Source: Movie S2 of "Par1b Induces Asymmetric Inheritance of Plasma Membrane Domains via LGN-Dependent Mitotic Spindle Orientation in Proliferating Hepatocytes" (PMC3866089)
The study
The authors ask how liver cells (hepatocytes) orient their mitotic spindle and their division relative to their apical surface. They use liver tissue and cultured lines, including HepG2, a human hepatic line whose cells form small apical lumens (bile canaliculi) between neighbouring cells.

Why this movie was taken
To follow one mitotic HepG2 cell live. No knockdown or other treatment is stated. The cells stably express ABCB1-eGFP (green), which marks the apical plasma membrane domain, and were transfected with H2B-mCherry (red), which labels DNA/chromatin. The spindle itself is not labelled. The grey layer looks like transmitted light, but the paper does not say so. Single panel, 25 frames, 4 min per frame, so about 96 min in all, played at 7 frames per second. Spinning disk confocal imaging; the general methods give z-stacks of 7 planes, 1.5 µm apart. No clock or scale bar is visible in the first and last frames.

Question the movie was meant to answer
How does the orientation of the mitotic apparatus behave over time relative to the apical domain, and where is the apical domain after division?

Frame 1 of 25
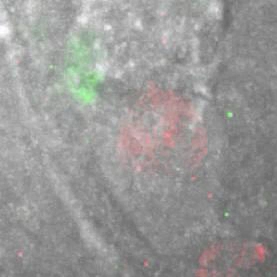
HepG2 cells, like hepatocytes, place their apical surface on the side of the cell, where neighbours enclose a small bile canaliculus. ABCB1, an apical export pump, marks that membrane, and here it is concentrated in one elongated patch beside the central cell, with little signal elsewhere on its surface. The patch is probably a canaliculus shared with a neighbour, although cell borders are too faint to say which cells contribute membrane to it.

When such a cell divides, astral microtubules pulled by cortical dynein, recruited in many animal cells by LGN and NuMA, turn the spindle, and the spindle axis sets the cleavage plane. That plane decides whether both daughters inherit apical membrane or only one does. The spindle is unlabelled, so the H2B-marked chromosomes must report its axis: a metaphase plate lies across it, and separating chromatids move along it.

The cell has not reached metaphase. Its chromatin still fills a broad, rounded nuclear territory, mottled with denser clumps and a chromatin-poor hole that is probably a nucleolus. This fits late G2 or early prophase, but uneven interphase chromatin would look similar, so condensation must be judged from later frames. With no plate, there is no division axis yet; the canaliculus lies off one flank of the nucleus as the reference.

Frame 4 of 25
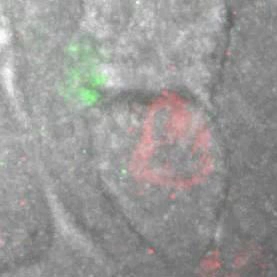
The cell is now condensing its chromosomes and appears to be entering mitosis. For about 8 min the H2B-marked chromatin thinned in the nuclear interior while its outline stayed rounded. In the last 4 min it changed faster, gathering into thick, smooth bands around chromatin-poor spaces, with a tapered rather than round outline. This supports the prophase reading over uneven interphase chromatin. Either condensed chromosomes line a still intact nuclear envelope, or the envelope has just broken down and chromosomes surround a forming spindle, as the early prometaphase ring does in other human cells. The abrupt loss of roundness favours breakdown, but neither envelope nor microtubules are labelled.

The border with the neighbour on the canalicular side has become a sharper arch, probably because the cortex is stiffening as the cell rounds. The ABCB1 patch lies at the end of this border, so apical membrane persists at the cell's corner as mitosis begins. There is still no plate, so no spindle axis can be read.

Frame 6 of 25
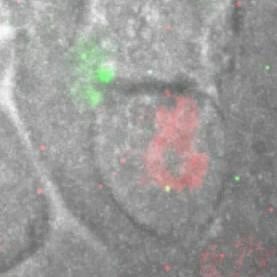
The cell is now in prometaphase, with its chromosomes being drawn together, probably by microtubules of a forming spindle. Over 8 min the wide H2B-marked outline first broke into irregular, angular arms, then compacted into a narrower, elongated mass with jagged edges. An intact envelope would not readily allow this, so envelope breakdown is now the stronger reading.

The remaining chromatin-poor hole, well away from the canaliculus, may be where spindle microtubules pass through a ring of chromosomes seen obliquely; it could also be a gap between chromosomes that have not yet congressed. The mass runs from near the arched border toward the cell's middle. If it became a plate in this orientation, the spindle would lie across it, roughly parallel to that border, but this is not yet a settled axis.

The cell's far end has changed from tapered to a smooth, rounded contour, supporting mitotic rounding. ABCB1 stays at the same corner; its brighter, rounder focus could reflect apical membrane compaction or a focus shift.

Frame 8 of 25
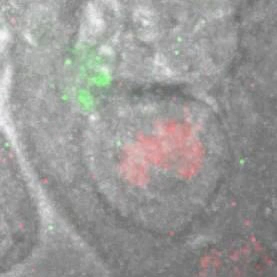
The cell is still in prometaphase, and its chromosomes are being repositioned as a group toward the cell's middle, probably by microtubule capture and motor-driven congression. The mass that ran inward from the arched border first spread into irregular arms. It then gathered into a broad arc lying obliquely across the cell, with most chromatin now clear of that border and a faint strand trailing toward it. The chromatin-poor hole has opened into a notch on the side away from the border, perhaps where a spindle pole sits within an arc of chromosomes.

My earlier provisional axis, parallel to the border, has not held. A plate in the new orientation would put the spindle nearer to perpendicular to the border, with one pole facing roughly toward its canalicular side. Spindle rotation could cause this, but so could chromosome rearrangement or tilt out of the plane.

ABCB1 stays concentrated at the same corner, in the same two compact foci as before, so the apical reference persists while the chromosomes reorient.

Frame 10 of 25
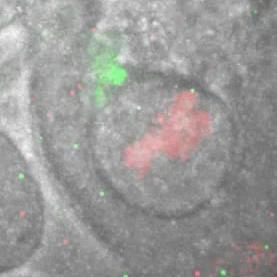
The spindle is gathering the chromosomes into a rough plate, and its inferred axis now points toward the apical domain. Within 4 min the H2B-marked arc closed its notch and became a narrower oblique band. By the next frame the band lay more steeply, its upper end close to the arched border, with ragged arms again jutting from both faces. The cell is therefore in late prometaphase; uncongressed chromosomes or a tilted plate would explain the ragged edges.

A line across this band runs almost straight to the ABCB1 patch, so one pole probably faces the canaliculus. This refines my last reading, since the axis points to the apical corner rather than perpendicular to the whole border. Dynein pulling on astral microtubules could turn the spindle this way, but uneven congression could also tilt the band, so the alignment must persist to count as orientation.

The cell outline is now a nearly complete smooth oval, indicating further rounding, yet ABCB1 stays concentrated at its corner.

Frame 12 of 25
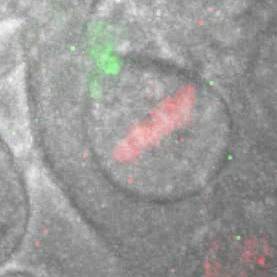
The cell has reached metaphase, or very nearly so: its chromosomes now form one straight, compact plate through the middle of the rounded cell. The H2B-marked band first narrowed while staying bent and ragged at its ends, then straightened and lost its side arms. Balanced pulling by kinetochore microtubules from both poles would produce this, roughly 30 min after the probable envelope breakdown. A faint H2B signal on the apical side could be a chromosome still to congress, but it barely exceeds background.

With a clean plate, the axis is more trustworthy. The inferred spindle points almost straight at the brighter ABCB1 focus, so one pole probably faces the canaliculus. The band briefly tilted steeper before returning, which could be spindle rocking or just chromosomes settling unevenly. The return to the apical-facing axis supports my last reading and would fit cortical dynein holding astral microtubules, although no motor or microtubule is visible.

ABCB1 remains at its corner, on one side of the plate. If this axis holds, cleavage would leave most of that apical membrane with one daughter.

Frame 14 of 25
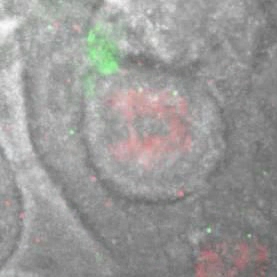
The cell has apparently entered anaphase, just after its metaphase spindle moved again. Within the first 4 min the H2B-marked plate, still single, swung roughly 30° and broadened, so the apical-facing axis in my last note was not fixed. The inferred axis now points more toward the arched border, past one side of the ABCB1 focus, though one pole probably still faces the canalicular side.

In the next 4 min the chromatin opened into two roughly parallel bands, joined by a thick bridge at one end and a thin strand at the other. Loss of cohesion between sister chromatids, with kinetochore fibres pulling them apart, would produce this; the bridge is probably late-separating chromosomes or their arms. The line joining the bands matches the axis predicted by the turned plate within a few degrees, as expected if chromatids move along that spindle. A plate tipped out of the imaging plane and seen as a hollow rosette is less likely but not excluded. Total H2B in the plane is almost unchanged, so the chromatin looks dimmer because it covers more area. The cell shows no clear elongation or furrow, which early anaphase does not require.

ABCB1 remains at its corner, so the chromosomes have moved relative to a stable apical reference.

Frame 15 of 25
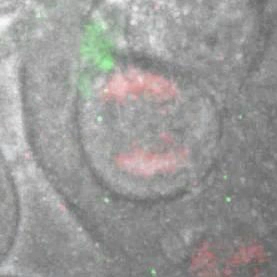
The spindle has now pulled the sister chromatids into two well-separated sets, confirming anaphase. In 4 min the distance between the H2B-marked sets grew by about 80%, both moving outward by similar amounts, as expected when kinetochore fibres shorten and the spindle elongates. The thick chromatin bridge has largely cleared, leaving small fragments facing each other across the gap, probably trailing arms or lagging chromosomes.

The separating sets give the most direct reading of the division axis. It runs from the arched border to the opposite cortex, pointing just over 20° to one side of the brighter ABCB1 focus, and it has not turned since the chromatids began to part. One set has arrived beside that border, its near end almost touching the apical patch. The spindle is therefore biased toward the apical side without aiming exactly at it.

No furrow is visible yet. A furrow midway between the sets would leave the visible ABCB1 domain beside only one daughter.

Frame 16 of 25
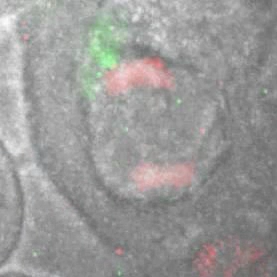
The spindle has carried the two chromatid sets into late anaphase, with their centres about 40% farther apart after 4 min. Each H2B-marked set has become slightly shorter and denser, and the fragments between them are gone. This suggests lagging arms or chromosomes have been gathered in, with no lasting bridge, although a fragment could have left the focal plane. With both sets near opposite cortices, further separation probably comes mainly from spindle elongation (anaphase B): midzone microtubules slide apart while cortical dynein may pull on the asters.

The division axis has barely changed and still passes about 20° to one side of the brighter ABCB1 focus, a few degrees closer than before but within measurement error. One set now lies against the arched border, its near end at the apical patch; the other lies at the opposite cortex.

The flank away from ABCB1 looks more angular, with an inner contour line, possibly an early furrow or overlapping borders. No clear ingression confirms cleavage yet.

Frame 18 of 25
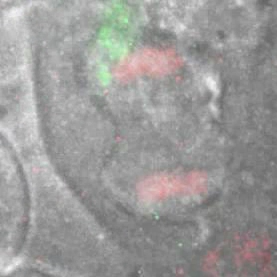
The cell has begun cytokinesis. For the first 4 min its flanks stayed convex, then within the next 4 min the flank on the canalicular side bent sharply inward between the chromatid sets. RhoA, activated by midzone signals, probably assembled the actomyosin ring that pulls this membrane in; neither is labelled. On the opposite flank the cortex has become bright-edged and irregular, which could be ingression or blebbing. My suggestion of an early furrow there in the last note is not supported, because that side remained convex 4 min later.

The chromatid sets moved roughly another 20% apart while their axis barely turned, so spindle elongation is continuing along a settled direction. H2B still marks dense bars, without clear decondensation.

The visible furrow lies near the midpoint and beyond the ABCB1 patch, not through it. It is therefore separating the apical domain, beside the nearer chromatid set, from the far daughter, although apical membrane outside this plane could be missed.

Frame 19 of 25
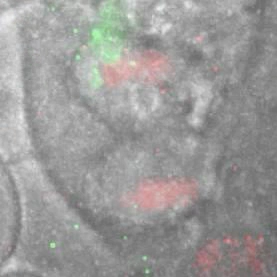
The actomyosin ring is probably still tightening. On the canalicular flank the furrow has cut roughly a quarter of the way across the cell's midzone in 4 min, reaching inward from the notch seen earlier. The opposite cortex, with its bright, irregular edge, now also bends slightly inward at about the same level. That favours ingression over blebbing alone, though one side remains clearly ahead.

The chromatid sets have hardly moved farther apart, by only a few per cent after allowing for drift of the whole field, and their axis is unchanged. Spindle elongation is therefore slowing as cytokinesis proceeds. The sets have become less evenly bar-shaped, which could be early telophase or a tilt, since H2B still looks compact.

ABCB1 remains entirely on the canalicular side of the furrow, including a narrow strip between the nearer chromatin and that daughter's outline. This strengthens the reading that the near daughter keeps the visible apical domain. The daughters are not yet seen to be separated.

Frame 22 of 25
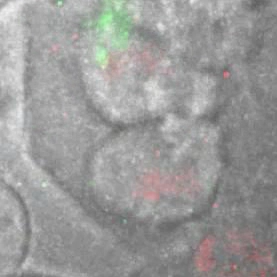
The two daughters are nearly separated, and the visible apical domain stays with the near one. The canalicular-side furrow deepened most within the first 4 min, then advanced slowly until a dark border spanned most of the midzone. The opposite furrow moved less, so closure is lopsided: the remaining connection, probably a narrow bridge around compacted midzone microtubules, lies toward the flank away from ABCB1. Whether it has been cut cannot be seen. Bright lobes there persist and shift, consistent with blebbing alongside ingression.

The chromatid sets are no farther apart, so spindle elongation has ended. Their combined H2B signal fell steadily, to less than half over 12 min, and became patchier, most strongly in the near daughter. The neighbouring interphase nucleus did not fade over the same period, so bleaching is not the main cause. Telophase decondensation fits, because spreading chromatin thins out in any one plane, but a shift of the daughters out of focus could contribute.

ABCB1 remains beside the near daughter's chromatin, with no convincing patch in the far daughter or along the new border. In MDCK cysts, vesicles carrying apical proteins are captured at the cleavage site, where the first lumen opens (PMC4822036); no such delivery is visible here yet.

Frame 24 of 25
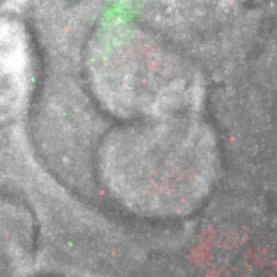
The daughters are leaving mitosis, and the division outcome is unchanged: ABCB1 stays with the near daughter. H2B signal in both has faded from uneven bars to faint, grainy patches, nearly all of it within the first 4 min. The neighbouring interphase nucleus again stays about as bright, so bleaching does not explain this. Telophase decondensation is likely, but so abrupt a fall suggests that the rounding daughters also shifted in focus. The chromatid sets are no farther apart.

The far daughter rounded up smoothly, mostly within the first 4 min, and the lobes beside the furrow became less ragged, probably as cortical contractility eases. The border between daughters has not clearly advanced. A pale strip now crosses it on the flank away from ABCB1, perhaps the remaining cytoplasmic bridge or a fold, so abscission remains unproven.

The inner tip of the ABCB1 patch lost its compact focus and became diffuse, through membrane remodelling or defocus. One speck near the presumed bridge vanished within 4 min, so it is not evidence for apical delivery to the midbody.

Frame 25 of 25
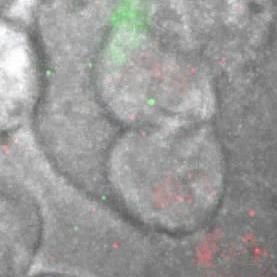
The daughters end the movie in late telophase or early G1, with the visible apical domain still held by the near one. In both, H2B now spreads as broad, faint patches with no bar left, fitting chromatin decondensing into new nuclei. The pale strip crossing the border away from ABCB1 is gone, and a dark contour now reaches that flank. The bridge may therefore have narrowed or folded, but a pale wedge and a second contour remain, so abscission is still unproven.

A bright speck in the ABCB1 channel has appeared in the near daughter, between its chromatin and the new border. An apical vesicle is possible, but similarly bright single-frame specks appeared earlier outside this cell, so it is not good evidence for apical delivery, and no lumen has formed there.

In this one cell, the spindle shifted before anaphase, then kept an axis directed roughly toward the apical side. Cleavage beyond the ABCB1 patch gave an asymmetric outcome, at least in the visible plane.

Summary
HepG2 cells enclose small canaliculi with their neighbours, so the position of a division plane can decide which daughter inherits apical membrane. The unlabelled spindle sets that plane, and the H2B-marked chromosomes reveal its axis. This cell condensed its chromosomes by 12 min, when its nuclear envelope had probably broken down, and rounded up while the chromosomes congressed. Its inferred axis changed repeatedly in prometaphase, then pointed within roughly 15° of the brightest ABCB1 focus from about 32 to 44 min, when the metaphase plate formed. By 48 min the plate had swung roughly 30°, and by 52 min chromatids were separating. Anaphase (52–64 min) kept one axis, about 20–25° to one side of that focus. A furrow appeared by 68 min beyond the patch and closed mainly from the canalicular flank, nearly separating the daughters by 84 min. Chromatin was decondensing by 96 min. ABCB1 stayed at the near daughter throughout, consistent with a stable apical domain. Cortical dynein is a plausible but unseen driver of the orientation.

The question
The movie answers partly. The mitotic apparatus was not fixed: the inferred axis varied through prometaphase (frames 6–10), pointed almost straight at the apical domain at metaphase (frame 12), turned just before anaphase (frame 13), then held a roughly apical direction while the chromatids separated (frames 14–18). One chromatid set ended beside the ABCB1 patch (frames 15–16). After division, visible ABCB1 lay with that near daughter, with no convincing patch in the other or along the new border (frames 19–25). The asymmetric outcome is clear in this plane, and another HepG2 cell in this study's Movie S3 likewise leaves its ABCB1 patch beside one daughter. Active spindle orientation is not proven, because spindle poles are unlabelled, tilt is possible, apical membrane outside the plane could be missed, and this is one cell.

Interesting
The final axis missed the brightest ABCB1 focus by 20–25°, and the lower ABCB1 strip on the cell's flank by more than 40°, placing one chromatid set along the neighbour border. The cue may be that contact or the junction edge rather than apical membrane itself. E-cadherin binds LGN and orients divisions at cell contacts (PMC5216124), and it helps orient spindles through NuMA in rat hepatic Can 10 cells (PMC13215057). Movie S7 of this study is described as showing NuMA-positive astral microtubules reaching mainly the apicolateral domain. I am moderately sure of the offset, unsure of its cause. Imaging centrosomes with LGN or NuMA in 3D, then perturbing each, would test this.

Furrowing led on the canalicular flank, apparently leaving the bridge on the flank away from ABCB1. In planar epithelial divisions, and in Can 10 cells that share a canaliculus between daughters, the furrow instead closes toward the apical side (PMC13215057), so this could affect where a new lumen starts. I am fairly sure of the asymmetry in this plane. Labelled myosin II and a midbody marker, followed for longer, would test its consequence.

ABCB1 formed two parts: a compact focus at the border corner and a second one lower on the cell's flank, present from the first frame and drawn out into a dim strip by metaphase. Between 64 and 68 min the compact focus dispersed while the strip brightened. This could be apical membrane redistributing as the cell cleaves, vesicles beneath it, or a focus shift; confidence is low. Junction markers (ZO-1), surface labelling and photobleaching would distinguish these.

